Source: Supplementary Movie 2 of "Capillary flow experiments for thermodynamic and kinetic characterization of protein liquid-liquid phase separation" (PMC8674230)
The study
The authors present Capflex, a capillary-flow method for measuring protein phase separation (dilute-phase concentration, droplet sizes, kinetics), and apply it to several purified proteins and peptides, with microscopy as a parallel check.

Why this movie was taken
It is part of the microscopy characterisation of droplets of human α-synuclein. There are no cells: the sample is 100 µM unlabelled wild-type protein in 10 mM sodium phosphate, 200 mM NaCl, pH 7.4, with 20% (w/v) PEG6000 as a crowding agent. Single-panel bright field, 40x objective, no fluorescent marker; the round objects are protein droplets. One frame per second; the printed clock runs from 0 to 51 s. Scale bar 5 µm. Unsure: two files carry this movie number, so this could instead be the companion recording, at the same frame rate, of the same kind of sample (24 h old) placed touching a drop of plain buffer. The age of the sample is not stated for Movie 2.

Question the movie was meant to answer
How do the droplets behave over about a minute, in position, size, number and any contacts with each other?

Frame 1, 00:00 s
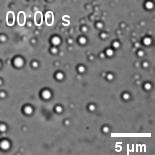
Α-Synuclein, a disordered 140-residue protein, has already split into two phases here: protein-rich droplets suspended in a protein-poor solution. Crowding by 20% PEG probably drives this by excluding volume and drawing water away from the protein, while 200 mM salt screens the charge repulsion between chains; contacts among the chains then hold the dense phase together. No label is needed, because the concentrated protein refracts light more strongly than its surroundings.

The droplets are round, as expected when surface tension shapes a liquid, although a bead that had set after rounding up would look the same at this size. They range from barely resolved specks to roughly 1 µm or a little more across, so nucleation and some growth came before the recording. Fainter, softer droplets probably lie out of focus as well as being smaller.

Several droplets sit side by side, including a large one with a smaller neighbour and a row of three, yet each keeps its own outline. They may be touching without having merged, or merely overlap at different heights. The coming minute tests this: liquid droplets that make contact should fuse and relax into one sphere, exchange through solution would shrink small ones while large ones grow, and Brownian motion or flow would move them. A single frame cannot separate these, nor reveal the sample's age.

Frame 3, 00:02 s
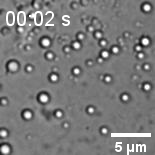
The droplets are being carried along by the surrounding solution, mostly away from the upper right and toward the lower left. Fixed marks in the background stay put, and droplets cover very different distances in 2 s, from about 0.1 µm at the lower right to over 1 µm higher up, so this is sheared flow rather than stage drift. Brownian motion, damped by the viscous PEG, probably adds some jitter. Evaporation or settling of the sample could drive the flow, as could a buffer drop at its edge; these frames cannot distinguish them.

The large droplet and its smaller neighbour have come apart, so they were never firmly joined and probably travel at different heights. The row of three has bent, with its outer member slightly farther away, while other neighbours have drawn closer. I see no fusion. The largest droplet at the left looks paler, probably because it is leaving focus, so this is not evidence that it is dissolving.

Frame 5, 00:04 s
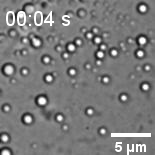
Two α-synuclein droplets have probably fused, the first direct sign that the dense phase is liquid. Below the large droplet near the right edge, two smaller ones closed on each other by 3 s; at 4 s a single round droplet, brighter and wider than either, lies between their former positions. Surface tension would drive this by reducing interface area, while the viscosity of the droplets and the PEG solution slows it. Rounding up within about 1 s argues against a set gel. Stacking along the optical axis remains possible, but explains the larger size less well.

Not every encounter ends this way: the neighbours in the central clusters keep separate outlines, through either height differences or a solution film that has not drained. A large droplet at the upper left has become pear-shaped where a small one meets it, perhaps the start of another fusion or only overlap.

The flow curves: upper droplets move left and down, while those at the lower left move down and slightly right. The largest droplet stays wide as its brightness varies, supporting defocus rather than dissolution.

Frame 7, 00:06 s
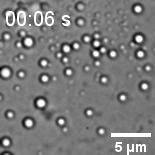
The large α-synuclein droplet at the upper left has absorbed the small one at its edge, the clearest fusion so far. Its pear shape at 4 s becomes one nearly round, slightly wider droplet by 5 s and stays round at 6 s. Its centre also shifts briefly toward the vanished partner, against the downward drift of its near neighbours, as expected when two masses join. Surface tension rounding a micron-scale droplet within about a second implies that the dense phase still flows readily; a set gel would probably have kept the bump.

The droplet formed earlier near the right edge remains single despite sheared flow, which strengthens fusion over chance stacking. By contrast, a small droplet beside one at centre-left has moved clear, and the central clusters rearrange without merging, so many apparent contacts are probably height overlaps.

The largest droplet at the left has brightened again, confirming defocus rather than dissolution. Paler droplets at the upper left sharpen too, probably carried into focus rather than newly formed.

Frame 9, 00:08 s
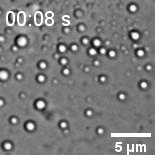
The α-synuclein droplets are coarsening by fusion, with three probable mergers in 2 s. The upper-left droplet, which had already absorbed one partner, takes up the paler one above it: at 7 s it bulges toward this neighbour, and by 8 s one wider, rounder droplet remains. The bulge relaxes within about a second, limited by the frame rate, so the dense phase still behaves as a liquid.

In the central cluster, an upper pair becomes one larger droplet by 7 s. To its left, two small droplets close in and leave one brighter, wider droplet by 8 s. This revises my earlier view of these clusters: at least some members lie at similar heights and can touch. Sheared flow probably brings them together, and fusion follows once the solution film between them drains.

Other neighbours stay separate, including the small droplet beside the upper-left one. The large droplet near the right edge now looks slightly pear-shaped, perhaps from a small partner or overlap.

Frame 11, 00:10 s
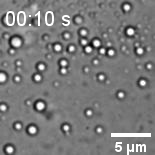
The flow now reads as a slow circulation: droplets at the right edge climb, those at the top right move left, those at the left sink and lower-left ones drift rightward, while one in the lower middle barely moves. Faint small droplets cross the larger ones' paths, so layers at different heights probably move differently.

Only some α-synuclein encounters end in fusion. In the centre-left column, a pale droplet closes on the upper member and is gone by 10 s, leaving it round and perhaps slightly wider: probably absorbed. Its larger neighbour below has closed from about 1.3 to 0.9 µm without merging; a solution film or a height difference may keep them apart. Right of centre, a droplet bulges at 9 s, but a small one stands clear beside it at 10 s, so that was overlap.

The pear-shaped droplet near the right edge is round by 9 s; this example shows why I cannot call that fusion on shape alone.

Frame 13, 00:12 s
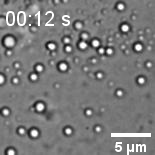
Two pairs of α-synuclein droplets fuse, and this time the intermediate stage is caught. In the centre-left column, neighbours about 0.95 µm apart at 10 s are joined by a neck at 11 s and form one wider, round droplet midway between them at 12 s. A pair in the central cluster follows the same sequence. So the column pair did lie at one height; it had been closing steadily and fused about a second after its members came this near, so any solution film between them drained quickly. Surface tension widens the neck and rounds the pair within about 1–2 s, resisted by droplet and solution viscosity, so the dense phase still flows.

The droplet just left of these looks like a third fusion, pear-shaped at 11 s and oval at 12 s, but is probably overlap. Three pale droplets seem to drift down and right together while it moves left: one appears to pass across it and emerge below, and another now overlaps its upper-left edge. Those pale droplets probably travel in a different layer.

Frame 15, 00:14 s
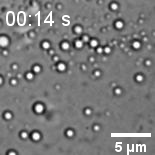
Α-Synuclein droplets fuse again in the central cluster. A vertical pair closes from about 1.05 to 0.95 µm by 13 s, and by 14 s one round, wider droplet sits between their former positions. Merging and rounding within about 1 s shows that the dense phase still flows.

The oval droplet to its left proves to be overlap: at 13 s a pale droplet distorts its outline, and by 14 s that one stands clear on the lower right, leaving the larger one round. Three pale droplets keep moving down and right while it drifts left, so opposing motion between layers now looks well supported.

Contact alone still does not decide the outcome. The pair right of the cluster stays about 1 µm apart, as before, and the centre-left pair closes slightly without merging; height offsets or undrained solution films could hold them apart. A faint satellite beside the large lower-left droplet vanishes by 13 s, perhaps absorbed, perhaps hidden behind it.

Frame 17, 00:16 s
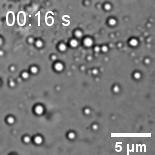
Α-Synuclein droplets keep coarsening by fusion. In the central cluster, the pale droplet wedged between two larger ones merges with the right-hand one by 15 s. The product is clearly wider and already round, and its centre has moved toward the lost partner. It stays single and round at 16 s, so a flowing dense phase still fits best.

The pale droplets drifting down and right also take part. At 15 s the lower of two is pressed against the large droplet below, whose outline is distorted. By 16 s it is gone and the large droplet is rounder and slightly wider, so it was probably absorbed. I earlier placed these pale droplets in a different layer; at least this one probably moved close enough in height to touch.

Three cases remain open: the droplet near the right edge bulges, and two smaller ones, lower right and far left, turn pear-shaped. The pair right of the cluster still sits about 0.95 µm apart, unfused.

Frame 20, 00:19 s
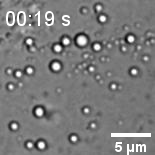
Α-Synuclein droplets coarsen through three fusions among the central droplets. The pair right of the cluster, unfused through several earlier frames, becomes one round, wider droplet by 17 s. Those two droplets therefore lay at similar heights, and slow drainage of the solution film probably set their wait. The large droplet below the cluster takes up a small neighbour by 18 s and widens slightly. At 18 s, five cluster droplets form an arc with separate outlines. By 19 s, its top member and the large one beside it have become the widest droplet in view, already round, between their former positions. Long waits followed by rounding within about 1 s suggest that film drainage, more than dense-phase flow, limits fusion.

At the upper left, two droplets look like one elongated body at 17–18 s, but a pale one stands clear below by 19 s, so they probably passed at different heights. The lower-right pear shape also resolves as overlap. More specks appear below the cluster, probably carried into focus; new nucleation is not shown.

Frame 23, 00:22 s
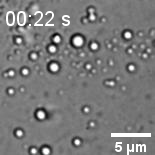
The larger α-synuclein droplets complete no fusion in these 3 s, but several pairs reach the contact stage that comes before one. At the top, two droplets close from about 1.4 to 0.9 µm and by 22 s a bright bridge joins them, probably an opening neck. Lower right of centre, two specks become elongated at 20 s and one brighter droplet by 21 s, probably a small fusion; that droplet then appears bridged to its larger neighbour. Overlap could still mimic either bridge.

By contrast, the pair left of the largest droplet stays about 1.3 µm apart while turning through some 20–25°. Shear rotates it like a doublet, possibly held apart by an undrained solution film. Its upper member is distorted at 22 s as a pale droplet crosses or meets it.

At the upper left, the pale droplet moves down and right as its former neighbour moves left, confirming separate layers. It also sharpens, probably by entering focus. Many specks persist beside large droplets, so exchange through solution is not visibly consuming them on this timescale.

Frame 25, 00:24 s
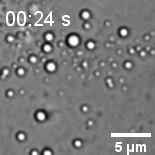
The bridged α-synuclein pair at the top completes its fusion, which confirms that its bright bridge was an opening neck. It is an elongated body at 23 s, and by 24 s one round, wider droplet has replaced it. Surface tension is therefore still reshaping a flowing dense phase within about 1–2 s. Its small neighbour stays outside the merger and now sits just below.

The other apparent bridge, lower right of centre, did not lead to fusion: that pair looks compact at 23 s but is two-lobed again at 24 s, with its axis turned. It is probably a doublet tumbling in the flow, or two droplets crossing in height.

The pair left of the largest droplet turns by roughly another 15° while staying about 1.3–1.4 µm apart. Its upper member is round again, with a pale droplet clear on its lower right, so the distortion was probably a crossing. A small droplet at the edge of the large one below disappears by 24 s; without clear widening, absorption and concealment remain equally possible.

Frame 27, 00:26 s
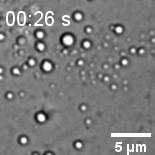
Α-Synuclein droplets keep fusing, though crossings between layers still imitate contact. The large droplet below the left-hand pair meets a small neighbour, is teardrop-shaped toward it at 25 s, and by 26 s is wider with only a slight bulge. This is probably absorption, and the remaining bulge could mean incomplete rounding or another droplet overlapping. At the right, a small droplet moves onto one member of a pair: that member is elongated at 25 s and compact at 26 s, but no brighter than before, so the small one more probably lies over or under it than inside it.

The two-lobed body lower right of centre separates into two droplets about 1.3 µm apart. This weakens my tumbling-doublet reading: they probably crossed in height, or touched without fusing. The top fusion product and its small neighbour also part, from about 1.3 to 2.1 µm.

The left-hand pair turns another 15° or so, now about 1.5 µm apart. Its lower member is distorted first on the left and then on the lower right, as if a pale droplet were crossing it.

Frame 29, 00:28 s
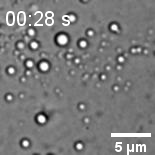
Shear in the surrounding solution keeps moving α-synuclein droplets across one another, and I see no convincing new fusion. Right of centre, two small droplets about 0.8 µm apart at 26 s form one elongated body at 27 s and one round body by 28 s. That body is no brighter than the larger droplet was alone, whereas a fusion product should be brighter and wider, so they are probably superimposed at different heights.

Several other apparent contacts resolve as crossings. Small droplets travel down and right while larger ones move left, so one leaves the teardrop-shaped droplet at the far left, another the lower member of the left-hand pair. A pale one seems to pass the large droplet at the upper right, leaving a tail on its other side. At the right, the small droplet separates again from the pair's outer member, on the opposite side from where it arrived. The pair itself closes to about 0.6–0.7 µm, still unfused.

The large droplet below the left-hand pair loses its bulge without visibly releasing a neighbour, supporting absorption. The left-hand pair widens to about 1.6 µm, so it is not a bound doublet.

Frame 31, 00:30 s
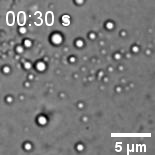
Α-Synuclein droplets fuse at the right, with the intermediate caught. The pair that had closed to about 0.6–0.7 µm is bridged at 29 s; one clearly brighter, wider, round droplet has replaced it by 30 s, while the outer neighbour stays separate. Surface tension therefore still rounds a flowing dense phase within about 1–2 s.

Below the largest droplet, two smaller ones look much the same: a dumbbell at 29 s, then a single round body at 30 s. Here, though, the body is only slightly brighter than the larger one alone, and the two had been moving at steady speeds toward each other from opposite sides, so crossing at different heights is the likelier reading.

Right of centre, the compact body formed by two small droplets elongates at 29 s and resolves into two bodies about 0.9 µm apart by 30 s. A liquid droplet would not split unprompted, so that was height overlap. Similarly, the tail of the upper-right droplet becomes a separate small droplet, supporting a crossing.

At the upper left, the pale droplet sharpens as it nears the left-hand pair's lower member, from about 1.6 to 1.2 µm, without fusing; it is probably entering focus.

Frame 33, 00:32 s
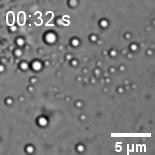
Overlapping droplets separate in these 2 s, and I see no convincing new fusion. The two α-synuclein droplets that looked like one below and right of the largest one form an elongated body at 31 s and stand about 1 µm apart by 32 s, each continuing on its earlier course. They therefore crossed at different heights; even a dumbbell followed by a round outline can be overlap.

The lower member of the upper-left pair repeats the pattern: it is angular at 31 s, then round with a small droplet clear on its lower right. Its sharpened neighbour stays about 1.3 µm away, unfused.

One absorption remains possible. The droplet left of the large one below loses its faint satellite by 31 s without widening measurably, so the satellite could equally be hidden or leaving focus. These two larger droplets stay about 1.5–1.6 µm apart without a neck, while a small one slides around the large one's edge and moves away. The paling droplets at the top are probably leaving focus.

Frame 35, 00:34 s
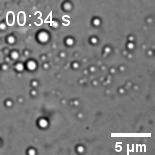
The droplet just left of the top-right one probably absorbs its faint satellite. It is elongated toward the satellite at 33 s and round, perhaps slightly wider, by 34 s, with the satellite gone. Rounding within about 1 s would again fit a flowing dense phase. It also shifts down while its larger neighbours move left, but that displacement seems too big for so small a partner, so it may simply travel in a different layer, and concealment of the satellite remains possible.

Elsewhere, shear mostly rearranges neighbours without fusing them. The centre pair parts from about 1.0 to 2.1 µm and the upper-left pair from 1.4 to 2.0 µm, so neither was bound. The two large droplets on the left stay about 1.5 µm apart with no neck. At the right, a small droplet closes on a larger one from about 1.6 to 0.9 µm, and lower down a faint one nears its larger neighbour. Both could be approaching contact or crossing at another height.

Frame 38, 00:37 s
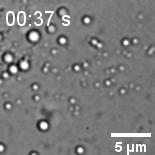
The upper member of the left-hand trio probably absorbs its faint satellite. It is drawn out toward that neighbour at 35 s and is wider and round by 36 s, with the satellite gone. Its centre also jumps about 0.5 µm toward the lost partner while the droplet below moves only about 0.2 µm, as expected when two masses join; its paler centre suggests some defocus, which may exaggerate the widening. The dense phase therefore probably still flows. Right of centre, specks also condense into one brighter droplet, perhaps another small fusion.

Shear keeps supplying encounters. The upper-centre pair closes from about 2.0 to 0.8 µm and now looks bridged; a neck or height overlap would both fit, as they would for an elongated body at the right edge.

Proximity still does not guarantee fusion. At the right, the small droplet swings around its larger neighbour and parts from about 0.9 to 1.2 µm, so that approach was probably a crossing. The trio's members remain about 1.4–1.5 µm apart.

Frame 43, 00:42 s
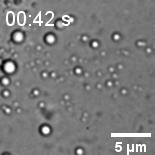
Two large α-synuclein droplets at the left, about 1.4–1.5 µm apart for several seconds without a neck, fuse between 39 and 40 s. One wider, round droplet sits midway between them and stays single to 42 s. The long wait and abrupt merger again suggest that drainage of the solution film, rather than dense-phase flow, sets the delay. Rounding within 1 s, even at this size, shows that surface tension readily overcomes the droplets' viscosity; it does not give that viscosity by itself.

A second fusion joins the pale droplet at the upper left to its brighter neighbour. They touch at 40 s, about 1.1 µm apart, and one round, wider droplet replaces them by 41 s. Paleness therefore need not mean a height difference too large for contact.

The bridged upper-centre pair was overlap: it looks single at 38–39 s, then separates to about 1.4 µm, the smaller droplet having passed leftward. The elongated right-edge body likewise resolves into two. A new elongated body there at 42 s remains ambiguous.

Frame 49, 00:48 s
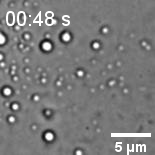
The largest α-synuclein droplet, at the left, probably fuses with a partner at the edge of view by 43 s: it jumps about 0.9 µm toward that neighbour and becomes visibly wider, as expected when two masses join, then leaves the field. Its paler centre suggests defocus too, which may exaggerate the widening.

One absorption also seems likely. At the lower left, an elongated droplet is round by 43 s and its satellite does not reappear. At the top, the pale droplet sharpens as it drifts right and down and meets a small one moving left at 46 s. The small one is hidden from 47 s, but the bulge it makes shifts from the larger droplet's right side to its upper side by 48 s, as expected of a droplet passing at another height rather than one being absorbed.

The elongated right-edge body was overlap, as a faint droplet leaves it, while the brighter member closes steadily to about 0.7 µm from its other neighbour without merging. Left of centre, a pair about 1.1 µm apart separates to 1.9 µm. The extra small droplets at the left were probably carried into view or focus; nucleation is not shown.

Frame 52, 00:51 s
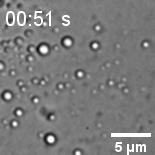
The right-hand α-synuclein pair, about 0.7 µm apart at 48 s, closes to a dumbbell at 49 s and fuses: one brighter, round droplet sits midway between them by 50 s and stays single at 51 s. Unlike the pairs that waited side by side, these two approached steadily, so this merger says little about film drainage; rounding within about 1 s again fits surface tension acting on a flowing dense phase. Below the left-hand large droplets, a faint satellite closes on its partner and disappears at 51 s, perhaps absorbed, perhaps hidden.

Other encounters pass without fusion. The small droplet hidden by the larger one at the top emerges on its far side at 49 s, still moving left at about 0.4 µm/s, so the two crossed at different heights. A small droplet slides around the upper large one and clears it, the elongated body right of centre releases a faint droplet, and shear stretches the row of three at the left. The pale-centred, dark-edged upper-left droplets are probably out of focus.

Overall, flow supplies contacts and some end in liquid-like fusion. Ripening through solution is not evident, since small droplets persist beside large ones; changing focus and traffic across the edges prevent a reliable count. Sample age remains unknown. The droplets do not visibly shrink, so dilution by buffer is not seen here, but the cause of the flow is still open.

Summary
Α-Synuclein has separated into protein-rich droplets within a PEG-crowded, protein-poor solution before recording begins (0 s). Throughout, sheared flow carries the droplets while fixed background marks stay put, at a typical 0.2–0.3 µm/s; it weakens at the upper left late on. Droplets at different heights move in different, sometimes opposite, directions, so the flow brings droplets together and also makes them cross without touching.

Some contacts end in fusion. The clearest are an absorption at the upper left (4–6 s), two necked pairs (10–12 s), a central merger producing the widest droplet then in view (18–19 s), a bridged pair at the top (22–24 s), a right-hand pair (28–30 s), two large left-hand droplets (39–40 s) and another right-hand pair (48–50 s). Products are round within about 1–2 s, as expected when surface tension reshapes a flowing dense phase. Other apparent fusions were crossings: single round bodies at 28 and 30 s were little or no brighter than their larger members alone and had separated by 30 and 32 s, and a small droplet hidden at the top at 47 s emerged on the far side at 49 s. Small droplets persist beside large ones to 51 s.

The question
The movie answers partly. Position is clear: droplets drift with a curving, sheared flow (compare 0, 10 and 22 s). Contacts are fairly clear: some droplets fuse and round up, best seen at 10–12, 22–24 and 39–40 s, while many neighbours separate unfused. Individual droplets grow by fusion, such as the central one at 19–22 s, but no ripening through solution is evident. The number of bright droplets in view falls from about 27–32 to about 10, but this mixes fusion with traffic across the edges and focal plane, so the sample's number and average size remain unanswered. Liquid behaviour is well supported for the fusing droplets only. This is the fusion recording, not the study's separate 24 h dilution recording, in which a large droplet shrinks away within about 20 s; no such shrinkage appears here. Sample age and the cause of the flow are not given.

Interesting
First, some pairs stay at nearly constant spacing for several seconds, then merge within about 1 s (about 0.95 µm at 12–17 s; 1.4–1.5 µm at 33–40 s), whereas others fuse as soon as they draw near (8–12 and 42–50 s). Slow drainage of the PEG solution film, residual charge repulsion, or a small height offset may cause the wait. Moderately sure of the delay, less of its cause; optical-tweezer fusion across PEG and salt concentrations would test it.

Second, rounding within 1–2 s at a radius near 0.5 µm implies, for a simple viscous liquid, a viscosity-to-surface-tension ratio no greater than about 2–4 s/µm. The frame rate makes this a loose limit, and viscoelastic condensates can depart from that simple scaling [PMC8514506]. In another study, α-synuclein droplets in 20% PEG recovered within 100 s in FRAP when fresh but were solid-like after 48 h [PMC10216457], so age matters. Fairly sure of the limit; high-speed imaging at known ages, with FRAP, would refine it.

Third, small droplets become conspicuous below and right of centre (about 3 there at first, about 12 by 24–32 s), which could reflect layering by height, transport into focus or fresh nucleation. The first two seem likelier, with low confidence. Confocal z-stacks of sparsely labelled protein in a sealed chamber would separate them and show whether evaporation drives the flow.

